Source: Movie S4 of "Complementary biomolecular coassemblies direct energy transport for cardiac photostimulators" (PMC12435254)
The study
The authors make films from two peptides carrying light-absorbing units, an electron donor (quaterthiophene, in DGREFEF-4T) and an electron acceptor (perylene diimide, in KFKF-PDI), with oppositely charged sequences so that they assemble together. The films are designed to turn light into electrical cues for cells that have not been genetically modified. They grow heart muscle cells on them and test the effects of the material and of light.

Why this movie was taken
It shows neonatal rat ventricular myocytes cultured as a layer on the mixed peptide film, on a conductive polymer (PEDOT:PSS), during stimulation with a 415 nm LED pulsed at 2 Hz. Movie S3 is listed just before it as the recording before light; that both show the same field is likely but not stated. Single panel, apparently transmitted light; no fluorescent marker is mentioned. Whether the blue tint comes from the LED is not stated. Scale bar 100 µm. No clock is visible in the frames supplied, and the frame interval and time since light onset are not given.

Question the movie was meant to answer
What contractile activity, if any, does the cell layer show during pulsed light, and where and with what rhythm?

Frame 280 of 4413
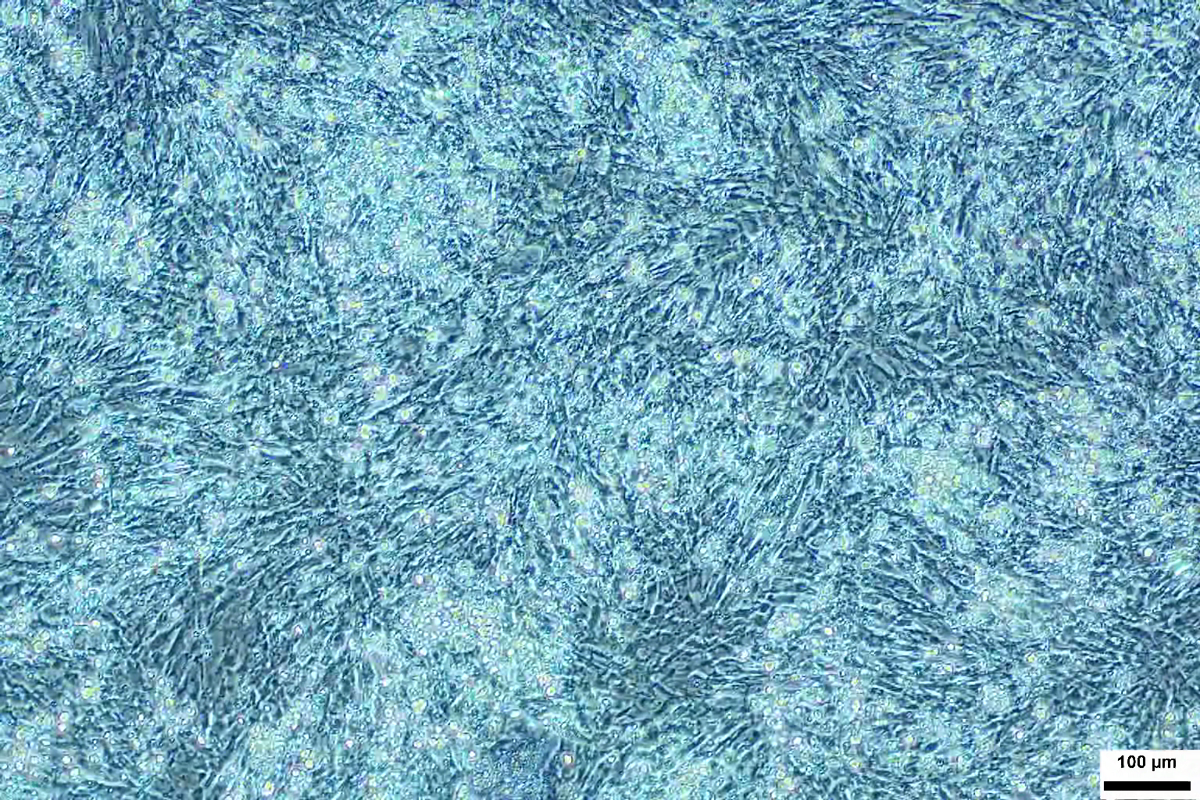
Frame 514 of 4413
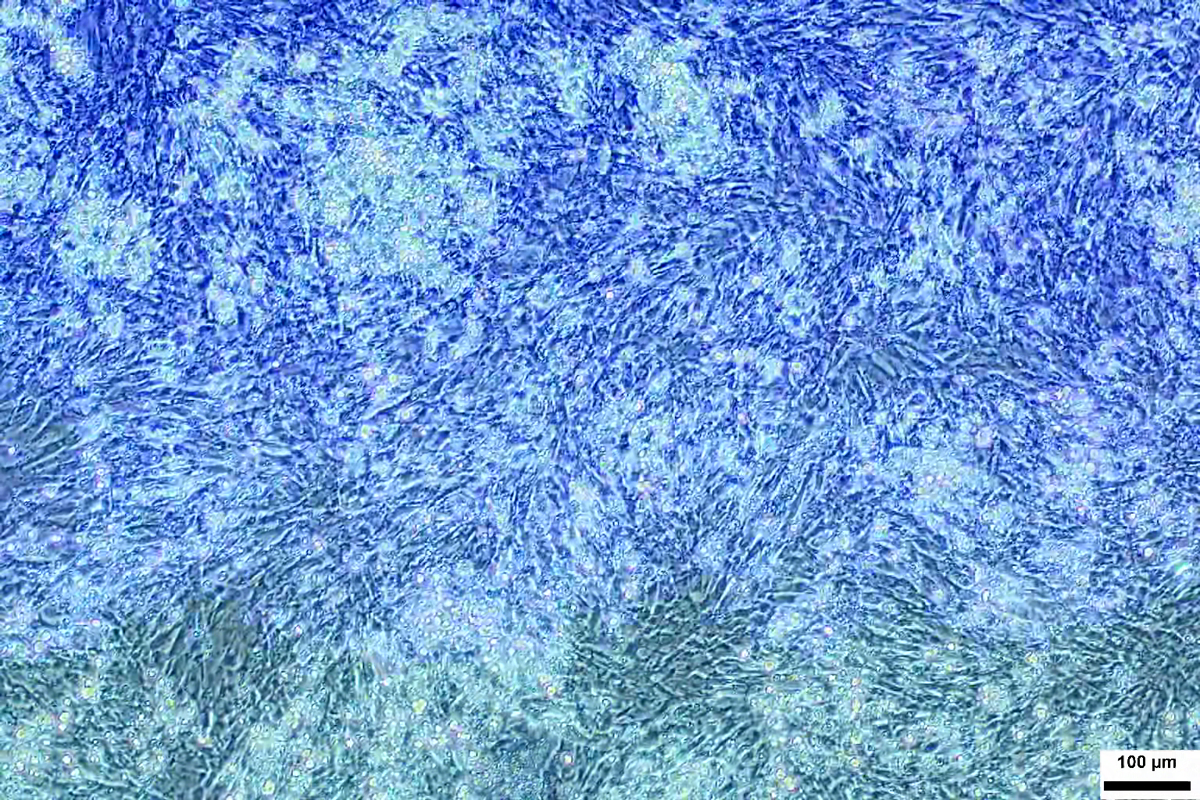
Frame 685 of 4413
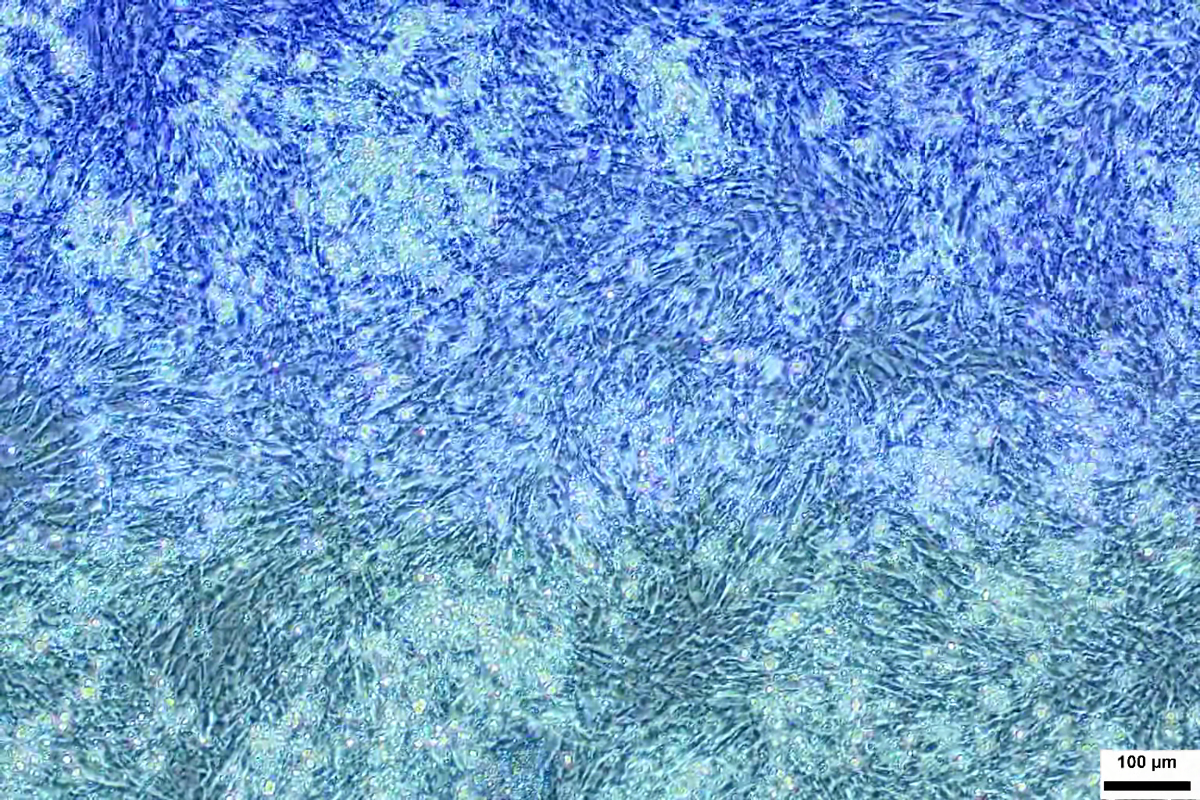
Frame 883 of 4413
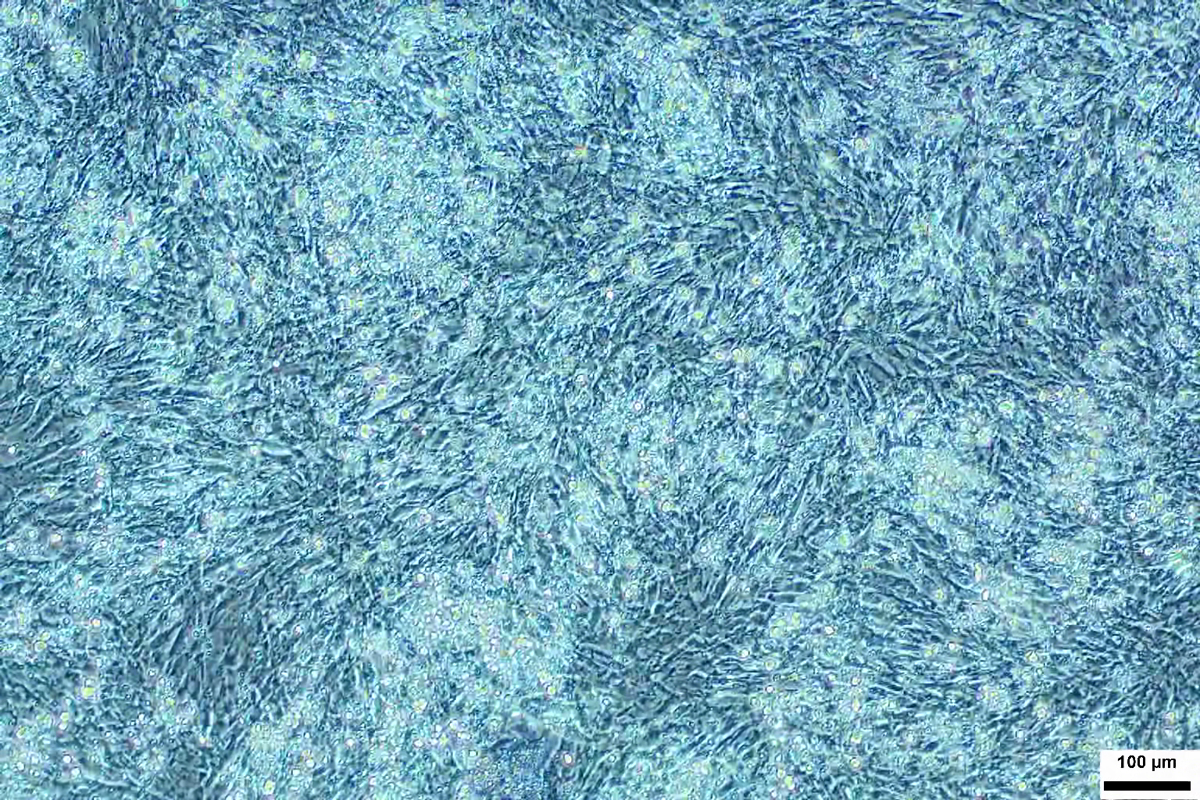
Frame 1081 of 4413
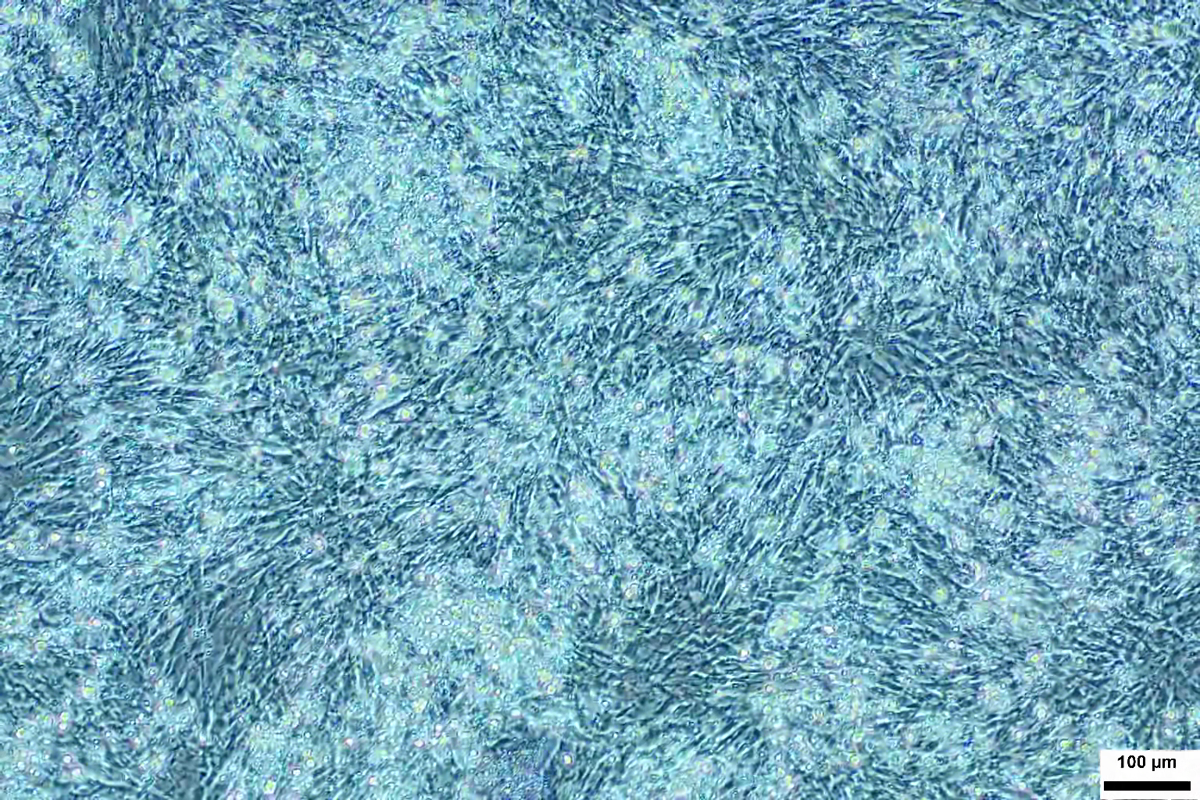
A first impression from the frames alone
Frames off the every-eighth grid argue against the 15 frames/s reading, so the biological tempo must be re-derived. The summary favoured about 15 frames/s, with runs about 23 s apart, because looks every eighth frame could alias the pulses. The contact sheets add frames off that grid. Lit off-grid frames 253, 514, 685, 1135, 1765, 2467, 2899, 3160 and 3781 all lie within about 12 frames of the roughly 88-frame pulse series. Off-grid unlit frames lie about 10 or more away. A pulse every 7–9 frames should have broken this pattern. If the LED truly ran at 2 Hz, two readings remain. At about 176 file frames/s (possibly with repeated camera frames) the movie lasts about 25 s, and each 'run' recurs every 1.9 s, like one slow beat. At about 2 frames/s the pulses are seen stroboscopically, the movie lasts about 37 min, and runs are bursts about 2.8 min apart. Full relaxation between adjacent looks fits the second better. So does the lit band, which tends to lie at the top of the field before a pulse's centre and at the bottom after it, with many partly lit frames. The first gives a more usual movie length and beat rate. The biology differs completely: single beats near 0.5 Hz, or long bursts with long silences. Pulses would also be far more numerous per rest in the second reading.

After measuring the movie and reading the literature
Timing argument rests on mislabelled frames
In 9 of 9 lit cases the frames said to disprove the roughly 15 frames per second timing look like neighbouring every-eighth frames shown under other numbers, so they say nothing about tempo; the true frame rate stays unmeasured, though the isolated beats speak strongly against the proposed 25-second reading.

How fast does the heart-cell sheet in Movie S4 really beat? The file carries no clock, and I could not decode consecutive frames, so the rate stays unmeasured. What can be judged is the argument that frames off the every-eighth grid rule out about 15 frames/s.

Those frames very probably were never off the grid. Only frames 1, 9, 17 and so on were decoded, and asking for others returns a neighbour. Nine of nine lit 'off-grid' pictures match, by eye, the nearest kept frame. Four fall midway between two kept frames that differ, and four of four show the half-even choice (chance 1 in 16). My viewer rounds ties down instead, so the sheets' rounding is inferred. The 88-frame agreement was thus built in.

What is real: 50 light events, 46 of 49 intervals 11 samples, an apparent 88-frame period also in 2 of 2 other lit movies and no regular pulses in 2 of 2 unlit ones. Sampled every eighth frame, 176, 17.6, 14.7 and several slower rates all give this.

The beats narrow the choice. Of 37 contractions, 28 occupy one sample and 9 two; 25 of 37 peaks are below 15% on both sides, while at a 10% threshold 4 of 52 events last three samples or more. At 176 frames/s most twitches would finish within 91 ms, against calcium transients of some hundreds of ms in Fig. 6B. A run is therefore several contractions, not one slow beat. Against this, the lit fraction (86 ms) would suit a 45 ms camera frame with repeats, and no opened paper gave a twitch duration. About 14.7 frames/s gives 301 s, matching the paper's 5-min window; 17.6 and slower aliases, 2 frames/s included, are not excluded. Band direction depends on unknown image orientation.

The same field before light (S3) already shows isolated contractions (50 of 54 in one sample) in active stretches, irregular early (gaps 15-75 samples) and 39-45 samples over the last four. So active and quiet stretches do not need the LED; whether light regularised them is untested. S4 contractions show no LED phase preference (R=0.13, p=0.45), but this detects locking reliably only for contractions up to 350 ms. The paper itself says pacing is not necessarily 1:1. Burst-pause beating is known (PMC4452796).

Verdict: an artefact of frame substitution. Container timestamps would settle the rate.

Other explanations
1) 176 file frames/s, 25 s movie, each run one slow beat: about 0.05. Against: 25 of 37 peaks return to below 15% on both sides, i.e. whole twitches inside 91 ms, several per run; Fig. 6B calcium transients last some hundreds of ms. I found no opened paper giving a neonatal twitch duration, so the bound rests on Fig. 6B and general knowledge. For: a 45 ms camera frame would give the observed lit fraction (17%, 86 ms against a 50 ms pulse); 9 of 37 events do span two samples. Unique frames at 176/s would give about 56 ms and are excluded; repeated camera frames are excluded only by twitch speed.

2) About 2 file frames/s, about 37 min: about 0.08. It fits isolated contractions and band drift, as the other aliases do. Against: 'within less than 5 min', indirect.

3) Other aliases (3.9-8.4 frames/s, 527-1,128 s): about 0.17 together; not excluded by pixels. The k=4 aliases (3.91, 4.09) came out second best in the label test, but that test is void.

4) Light-paced rhythm: not shown. R=0.13, n=46. Simulated power is 0.95 or more only if the locked contraction lasts 350 ms or less; 0.51 at 400 ms, 0.14 at 450 ms. Longer locked contractions are not excluded.

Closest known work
PMC4452796 (opened in passages) is nearest: neonatal rat cardiomyocyte monolayers with pauses over 3 s and 'occasional pauses between bursts of faster beats' on PDMS 1:20. Same: irregular burst-pause beating without stimulation. Different: substrate, no light, known clock. PMC12435254 (source, opened in passages): same movies; arrhythmic cells and no obligatory 1:1 pacing. PMC5017731 (opened in passages): neonatal rat myocyte contraction; no usable twitch duration in the passages read. PMC9178357 (search result only, not opened): frame-rate needs in cilia-beat video. Left as new: nothing biological; only that this timing argument is a display artefact.

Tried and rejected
Alias test with sheet labels as true frame numbers: reproduces the claim, but circular. Repeated-frame search by adjacent-sample difference: no regular duplicates, but every-8th sampling cannot test neighbours. Quadratic-drift LED fold: failed, over 90 unlit samples inside every lit window, so lit fraction was counted directly. Displacement to a median template: many blocks fail after about sample 500 in S4 and throughout S3, so pairwise shifts were used and S4 only to sample 410. S3 active stretches are irregular: onset gaps 65, 58, 75, 15, 20, 58, 55, 41, 42, 39, 45 samples, so my earlier 'same cycle' for S3 is narrowed to the last four gaps (39-45), which resemble S4. One S3 event spans five samples. S2's large motions cluster in the middle third, not analysed.

